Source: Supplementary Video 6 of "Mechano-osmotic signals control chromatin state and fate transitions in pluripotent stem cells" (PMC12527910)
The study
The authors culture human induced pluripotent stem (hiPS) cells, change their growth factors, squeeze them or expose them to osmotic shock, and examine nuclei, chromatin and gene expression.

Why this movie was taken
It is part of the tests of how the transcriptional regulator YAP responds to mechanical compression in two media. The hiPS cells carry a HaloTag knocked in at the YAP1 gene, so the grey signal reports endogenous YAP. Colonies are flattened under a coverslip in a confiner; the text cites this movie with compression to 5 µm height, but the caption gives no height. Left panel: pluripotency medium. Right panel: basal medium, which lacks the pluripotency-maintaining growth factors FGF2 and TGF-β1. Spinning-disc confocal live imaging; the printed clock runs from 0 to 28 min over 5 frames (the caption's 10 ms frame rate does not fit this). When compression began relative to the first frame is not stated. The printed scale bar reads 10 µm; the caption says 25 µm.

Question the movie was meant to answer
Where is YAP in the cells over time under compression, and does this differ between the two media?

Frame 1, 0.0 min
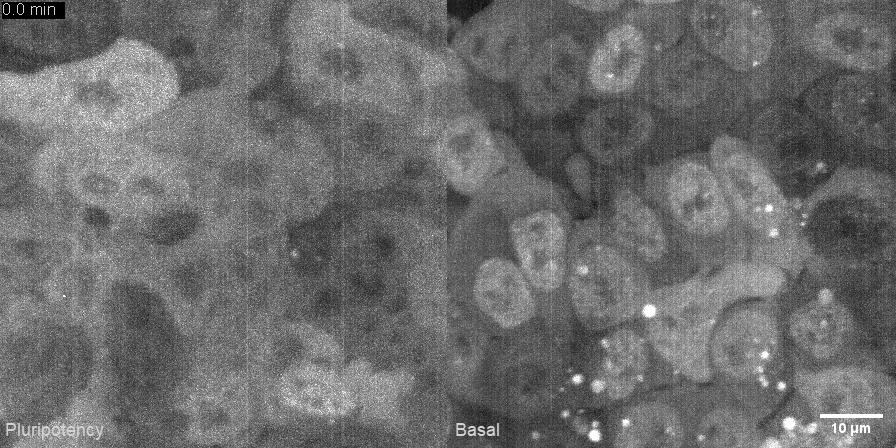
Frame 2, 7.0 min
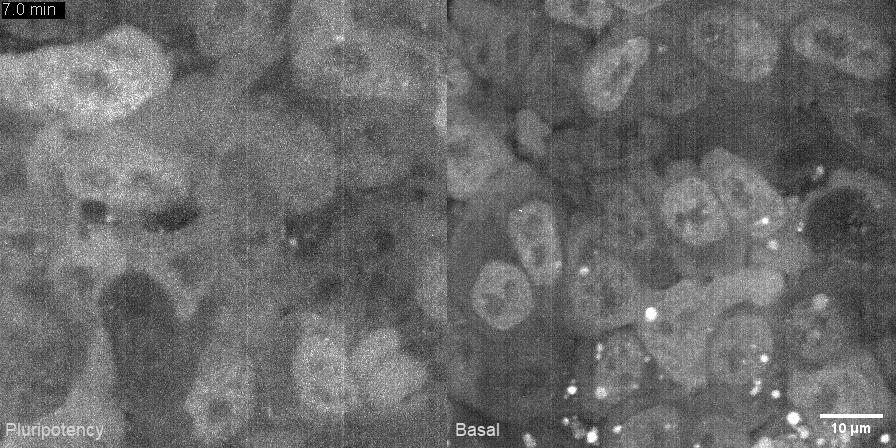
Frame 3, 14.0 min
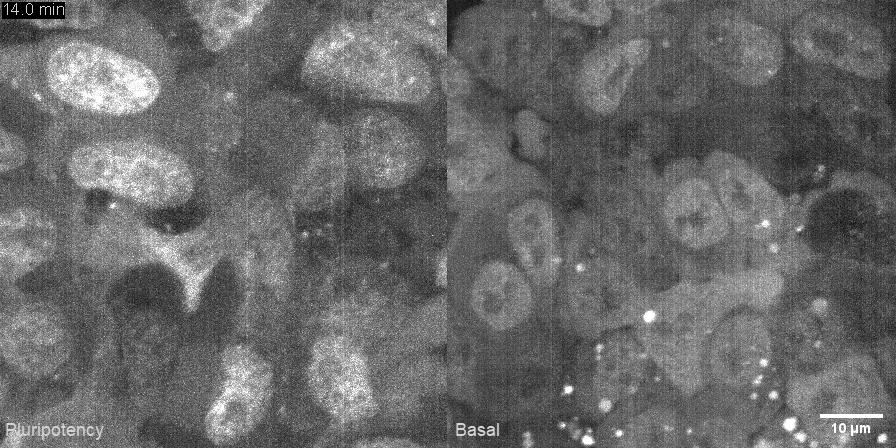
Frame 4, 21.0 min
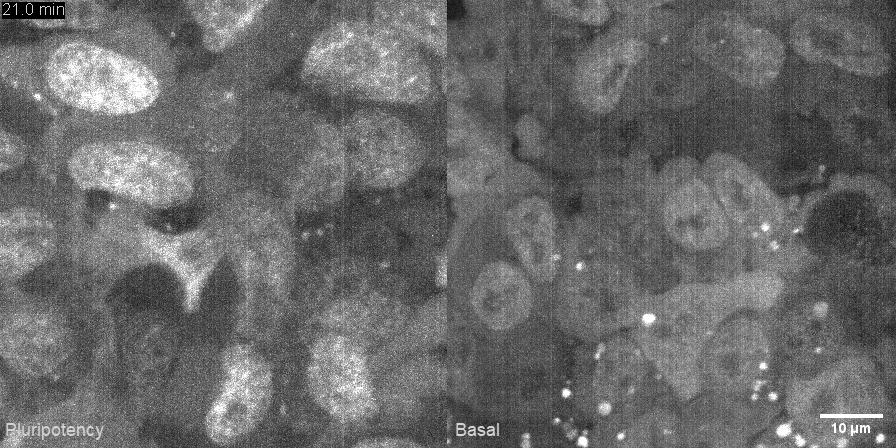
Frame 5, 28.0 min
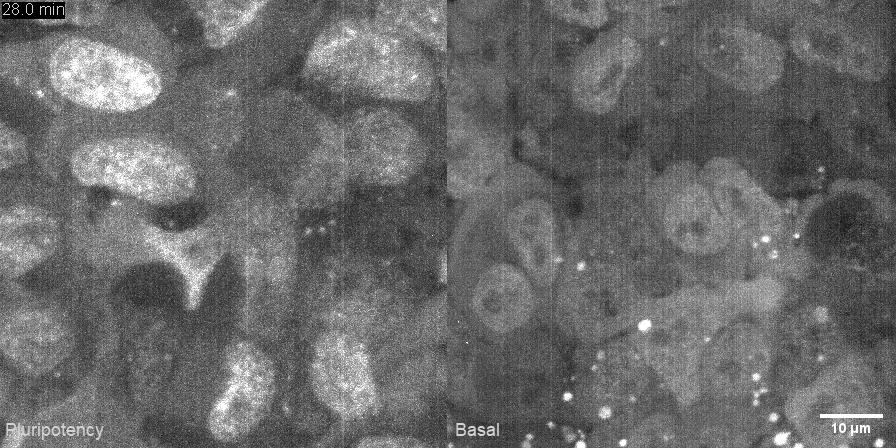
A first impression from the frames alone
Nucleolar exclusion of YAP becomes much less distinct after nuclear entry. Seen: at 0 and 7 min the neighbour has two clear YAP-poor nucleoli and the brightest cell has one broad one. From 14 min these holes are shallow or hard to find within a granular fill, although nuclear YAP is higher, which should make excluded bodies stand out more. A lower-edge pluripotent nucleus and several basal nuclei keep visible holes. Inference: nucleoli may have moved, flattened out of plane or reorganised under load, or YAP may enter them. Signal from above and below, or display saturation, could fill the holes. The notes do not explain this change.

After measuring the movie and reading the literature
YAP-poor holes fade in some nuclei, not all
When squeezed stem-cell nuclei fill with YAP, the dark YAP-poor spots (probably nucleoli) clearly become shallower in one of five measured nuclei but stay as deep or get deeper in two others, and because the view jumps to a different-looking optical section at that moment the movie cannot show that YAP enters nucleoli.

YAP normally spreads through the nucleoplasm and leaves round dark areas that are probably nucleoli, though nothing in this movie marks them. The first reader saw these areas fade in two pluripotent nuclei as compression drove YAP inward. The tests that would settle why, a z-stack and a nucleolar marker, are not available here.

The pixels support one of the two named nuclei. In the neighbour beside the dark pockets, the right hole falls from 0.21 and 0.20 of its surroundings to 0.15, 0.13 and 0.10, and the left one from 0.17 and 0.15 to 0.13, 0.07 and 0.13. The right-hole loss holds at all disc sizes; the left hole mainly shrinks. In the brightest nucleus the hole looks smaller but keeps its fractional depth (0.21 before, 0.21-0.24 after), and its absolute deficit grows. A lower-edge nucleus deepens from 0.25 to 0.31. Two further nuclei are weak or unstable; one of them, at top right, leans towards the reader's view. So one of five pluripotent nuclei clearly loses contrast, two do not and two are unclear. Two of seven basal nuclei also fall, so the effect is neither general nor limited to one medium.

What changed? The left panel jumps between 7 and 14 min: nuclei absent before come into view, pocket edges sharpen, and the picture is then stable. The nuclei are also visibly granular. I first thought that grain could hide intact holes, but a synthetic hole of about the early strength, placed in the late neighbour, still stood out in 93% and 87% of positions in frames 3 and 4, and 48% in frame 5. Grain alone is therefore not enough. Clipping is excluded, because almost no hole pixel is saturated, and so are copied frames.

I favour, at about 60%, a changed optical section that cuts some nucleoli off-centre, because the outcome differs from nucleus to nucleus. This is inferred. Real nucleolar flattening or rearrangement is the main rival, at about 25%; nucleoli deform, fuse and split in squeezed cancer nuclei (PMC11574006). Entry of YAP into nucleoli is possible for the neighbour but unlikely in general, at about 10%, because two nuclei that gained YAP kept their holes.

I found no mention of nucleoli in the paper. It plots only nuclear-to-cytoplasmic ratios, and Extended Data Fig. 2i shows a dark hole persisting 30 min after stronger compression. No other movie contains YAP. A z-stack with NPM1 on raw data would settle the neighbour.

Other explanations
1. Nucleoli really flatten, move, shrink or rearrange under load, about 25%. For: nuclear height falls strongly in Fig. 2m; the brightest hole and the neighbour's left hole look smaller; nucleoli deform, fuse and split in confined migrating cells (PMC11574006). Against: no marker or z; the lower nucleus keeps a large deep hole.
2. YAP enters nucleoli, or exclusion weakens, in some nuclei, about 10%. For: the neighbour's right hole becomes shallower at every disc size, and grain does not explain it. Against: no loss in 2 of 5 nuclei in which YAP also rose.
3. Grain alone hides intact holes, about 4%: mostly rejected by the injection test, though in frame 5 only 48% of synthetic holes stood out.
4. Display saturation, about 1%: hole pixels are essentially unclipped. Copied frames: rejected.
The reader expected more nuclear YAP to make holes stand out more: true for absolute deficit (2 nuclei), but fractional depth need not rise.

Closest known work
Nearest: PMC11574006 (opened, passages): NPM1-marked nucleoli deform, fuse and split in nuclei squeezed through 2 µm channels. Same: nucleoli change when the nucleus is deformed. Different: migrating cancer cells, true marker, no YAP measurement in the passages read. Left as new, if real: loss of the YAP-poor hole in axially compressed pluripotent nuclei, seen clearly in 1 of 5 nuclei.
PMC12527910 (source, opened): YAP nuclear entry under compression; no nucleolar analysis found. PMC11862009 (opened, passages): confinement alters HP1alpha condensates. PMC13242282 (opened; no match for nucleolus): YAP condensates under hyperosmotic stress. PMC8767199 (opened, passages): live nuclear YAP in mouse embryos; no nucleolar statement found.

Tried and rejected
Saturation filling the holes. Copied frames. A pluripotency-only effect. Grain alone as the full explanation, which I first favoured, failed an injection test in frames 3-4. The early-frame false-hole null uses an annulus because nuclear outlines are unclear, and is weaker. Whole-nucleus minimum as an automatic depth was dropped because it often found edges or grains. Pocket-edge sharpness cannot separate refocus from flattening.

